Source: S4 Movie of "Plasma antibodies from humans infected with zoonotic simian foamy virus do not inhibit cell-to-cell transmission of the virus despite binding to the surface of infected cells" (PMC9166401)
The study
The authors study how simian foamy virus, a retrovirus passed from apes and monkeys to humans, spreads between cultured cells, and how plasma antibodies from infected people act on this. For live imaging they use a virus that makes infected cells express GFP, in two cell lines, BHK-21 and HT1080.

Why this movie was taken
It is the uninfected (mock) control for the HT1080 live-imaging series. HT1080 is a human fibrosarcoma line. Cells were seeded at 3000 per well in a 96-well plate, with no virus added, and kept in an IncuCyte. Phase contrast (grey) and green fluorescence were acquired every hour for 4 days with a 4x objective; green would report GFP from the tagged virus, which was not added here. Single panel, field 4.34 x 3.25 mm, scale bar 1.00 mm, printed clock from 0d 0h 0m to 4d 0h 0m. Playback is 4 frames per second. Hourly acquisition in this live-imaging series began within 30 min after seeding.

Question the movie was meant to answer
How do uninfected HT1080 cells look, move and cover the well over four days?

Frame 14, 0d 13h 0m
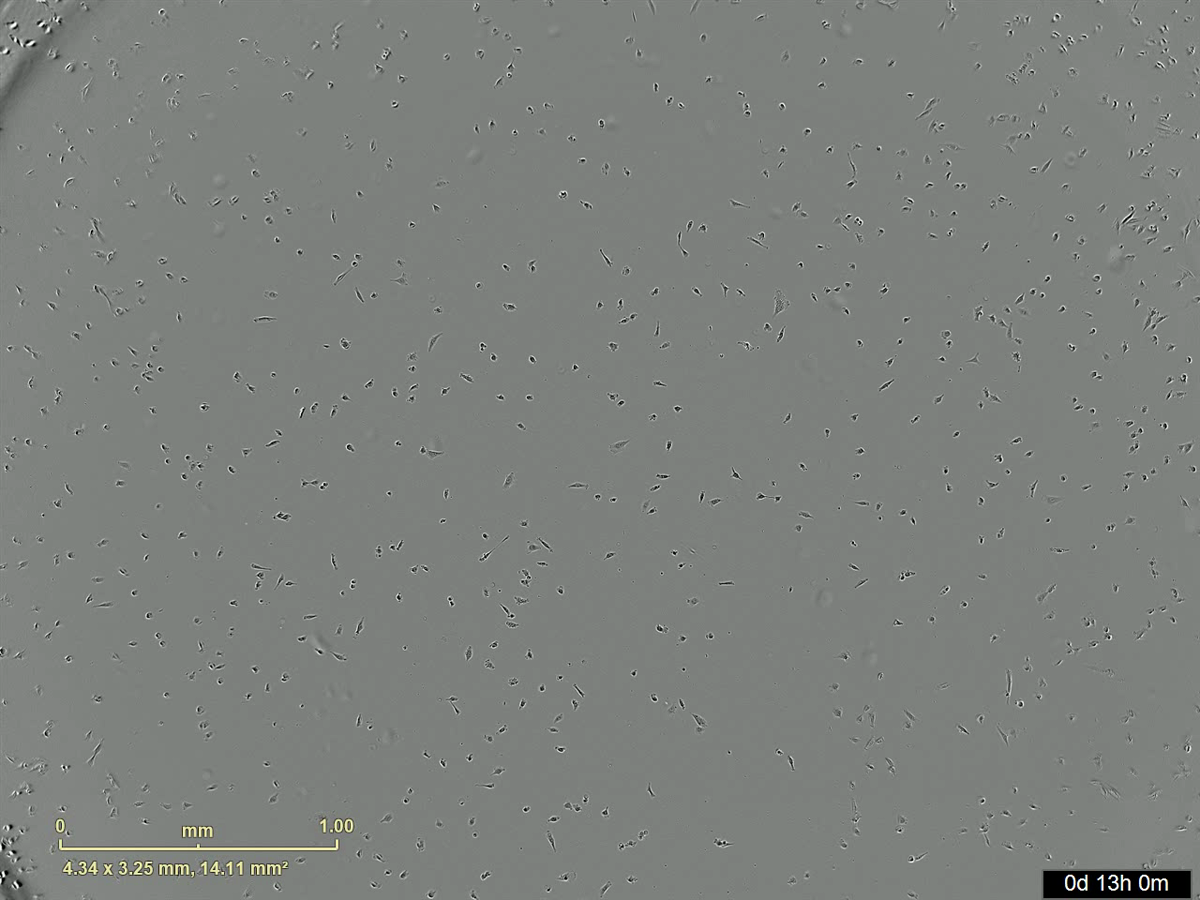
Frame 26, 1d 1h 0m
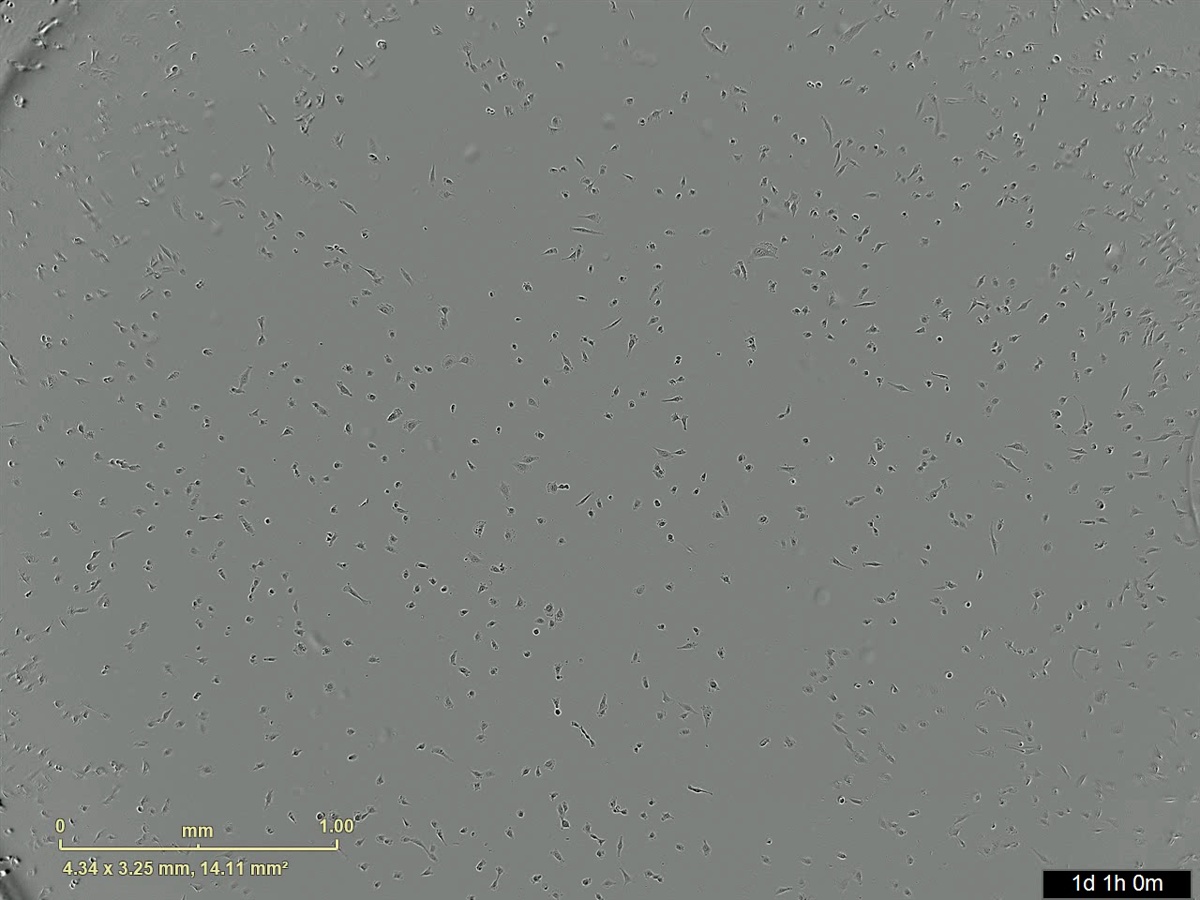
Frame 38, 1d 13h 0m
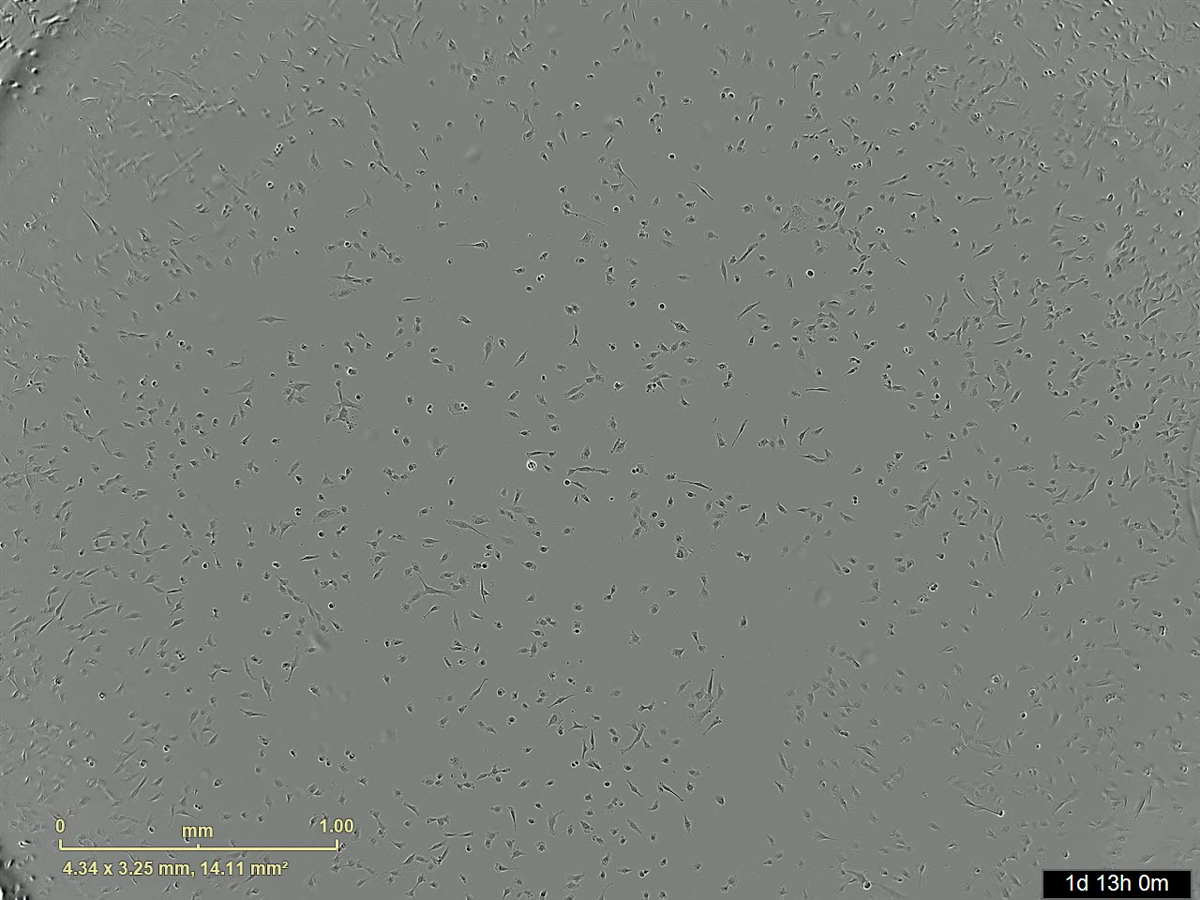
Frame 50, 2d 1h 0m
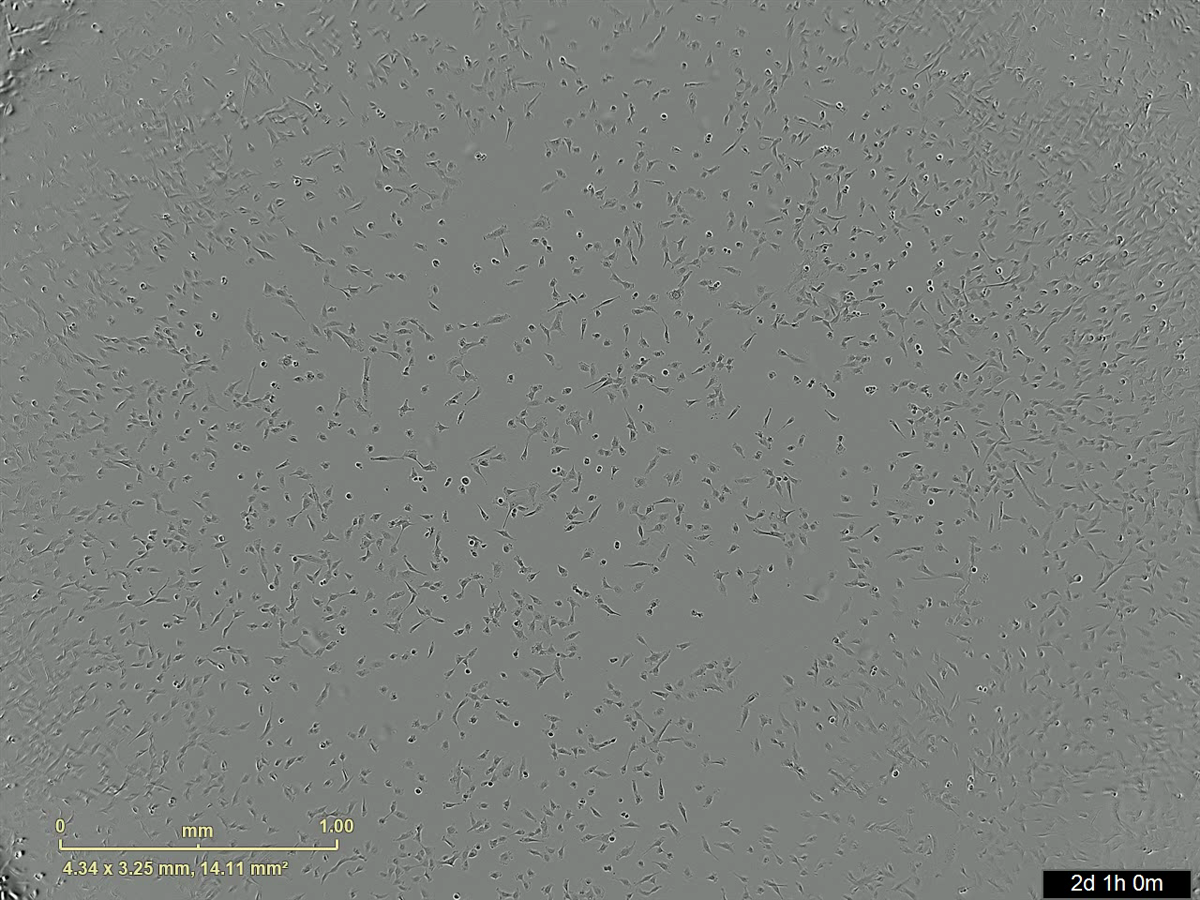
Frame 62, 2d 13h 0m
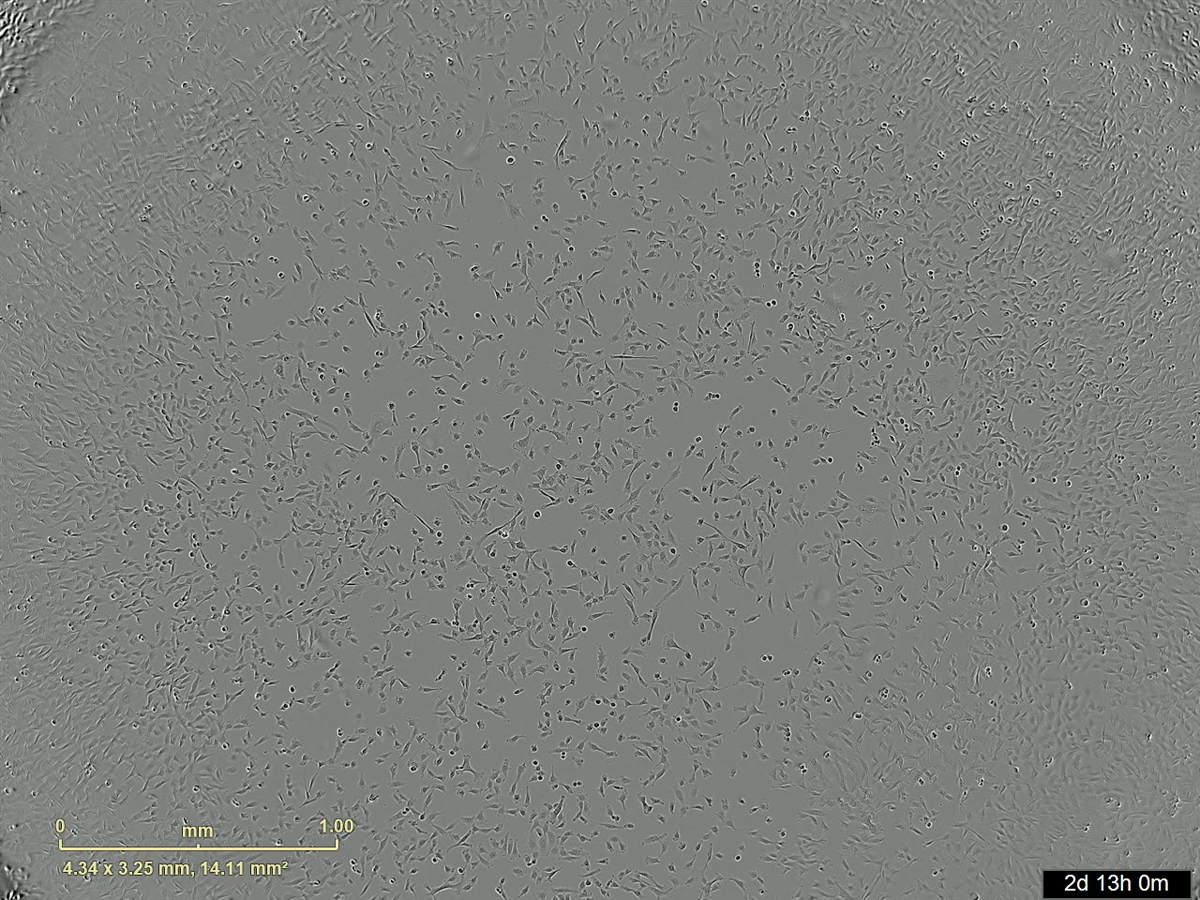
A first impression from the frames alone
One giant, motile, flat cell persists for about 3.5 days with no visible division while the population doubles several times. Seen: a cell far larger than its neighbours is present soon after seeding. It crawls hundreds of micrometres at about 1d-2d, spreads to 100-200 µm, and a territory linked to it stretches to about 300 µm late on. No division is seen at hourly sampling. Known: tumour lines can contain polyploid giant cells that survive without forming colonies. Inference: this may be a polyploid or multinucleated HT1080 cell that keeps polarity and motility without proliferating. It matters here because foamy virus makes syncytia, so a virus-free giant cell is a direct confounder for scoring infection by size. Continuity is less certain where it crosses a fixed plate mark.

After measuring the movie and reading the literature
A virus-free giant cell persists without visibly dividing
In the uninfected control, one very large flat tumour cell could be followed with good confidence for more than two days, and probably for nearly four, roaming without ever being seen to divide while the culture around it grew more than tenfold.

First, what could not be tested: nuclear number, DNA content and arrest. The film has no nuclear label, and there is one giant cell in one mock well, so every statement is n = 1.

The cell is real. A coarse-grained cell at about (780,291) in frame 4 can be followed hour by hour in a stage-corrected window. It crawls, spreads a broad lamella around a granular centre about 40 um wide, and has four to five times the median segmented area, although some touching clusters are as large. It never visibly rounds or splits, while ordinary cells do so in the same view and the central cell count rises from about 500 to over 8,000. Failed cytokinesis between hourly frames could be missed.

Later a smooth territory ringed by small cells lies where the giant was last seen. At frame 68 it is textured rather than bare, and at frames 74-78 it has a granular core separate from the plate mark. It stretches to roughly 250-300 um at frames 87-88. Links at frames 33-34 and 59-65 are weaker, so identity is good to about 2 d 9 h and only probable to 3 d 18 h.

Movement is less decisive than it first looked. The fastest 12 h gave 478 um, and 31 of 39 overlapping windows exceed 150 um, but only 1 of 4 non-overlapping windows does. Linked ordinary tracks are shorter (maximum 255 um), yet a random check of six starting points found one debris particle and three tracks that could not be followed. That this cell at times exceeds the paper's 100-150 um for uninfected cells is seen; that giants as a class outrun ordinary cells is not shown.

The best explanation is a spontaneous polyploid or multinucleate cell carried over from the stock. A senescent, over-spread cell remains possible. A GFP virus syncytium is very unlikely: green at the cell equals background.

The source paper does not report it in the live-imaging text or in Figs 10, 11, S2, S8, S9 or S10. The kind is known: PMC10338627 describes such cells at low numbers in untreated cultures and shows drug-induced ones do not divide and migrate farther net; PMC2669054 filmed spontaneous sarcoma multinucleated cells, mostly Ki-67 positive. What remains is one untreated HT1080 example in a virus control, with a practical point: a large flat outline alone does not prove an infected syncytium; GFP or nuclear counts are needed.

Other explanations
1. Senescent or over-spread cell without extra DNA: fits flatness, granularity and no division; early mobility is slightly against it; not excluded; about 17%. 
2. Syncytium from stray virus: no GFP at the giant (3.49 against 3.34 background; 72 in a GFP-positive S2 cell), and the mock reaches higher confluence than infected wells (Fig 11F). Virus lacking GFP is not formally excluded; under 3%. 
3. Several overlapping ordinary cells: one outline and one granular centre at f25, f26, f30, f36; under 5%. 
4. Track joins two objects, or the late territory is a gap: texture and granular core argue against a gap, but the plate-mark crossing leaves about 25% that the late object is another giant. 
5. Stage-jump artefact: jumps are horizontal and reversible and were corrected; the f20-32 travel is largely vertical (103 px); excluded.

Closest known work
PMC10338627 (opened), the nearest: enlarged, granular, non-dividing polyaneuploid cells, said to exist at low numbers in untreated cultures; cisplatin-induced PC3 giants go farther net in 24 h and more directly. Same: large, granular, no division, sizeable net movement. Differs: PC3, drug-induced, ploidy measured; size within each group did not correlate with motility there, which speaks against size itself driving movement. 
PMC2669054 (opened): untreated myxofibrosarcoma lines, 2 of 226 and 4 of 50 cells multinucleated at the start, traced 72 h; failed cytokinesis; 81-85% of multinucleated cells Ki-67 positive. Same: spontaneous sarcoma giants filmed for days. Differs: other lines, proliferative. 
PMC5343895 (abstract only): radiation-induced multinucleated giants adherent and viable up to three weeks. 
PMC6199859 (abstract only): staurosporine-induced flat A549 giants kept resting for two months. 
What is left as new: one untreated HT1080 example in a virus mock control. No paper on spontaneous HT1080 giants came up, within openly licensed titles and abstracts.

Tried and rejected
Whole-frame phase correlation locked to zero against the fixed reference (probably the printed overlay); plate marks used instead. Area segmentation merges neighbours from f28 and was dropped there. The low-texture area falls after f78, but contrast rises through the movie, so squeezing by the crowd is not claimed. Bare-plate comparison at f74-78 failed. Other f84 patches could not be followed as persistent giants. The claim that the giant outruns its neighbours was weakened after the random check found debris and unresolved cells among the comparison tracks. My earlier statement that other 12 h windows give 55-174 um was replaced by the full set of 39 windows. Frame 1, out of focus, was excluded.

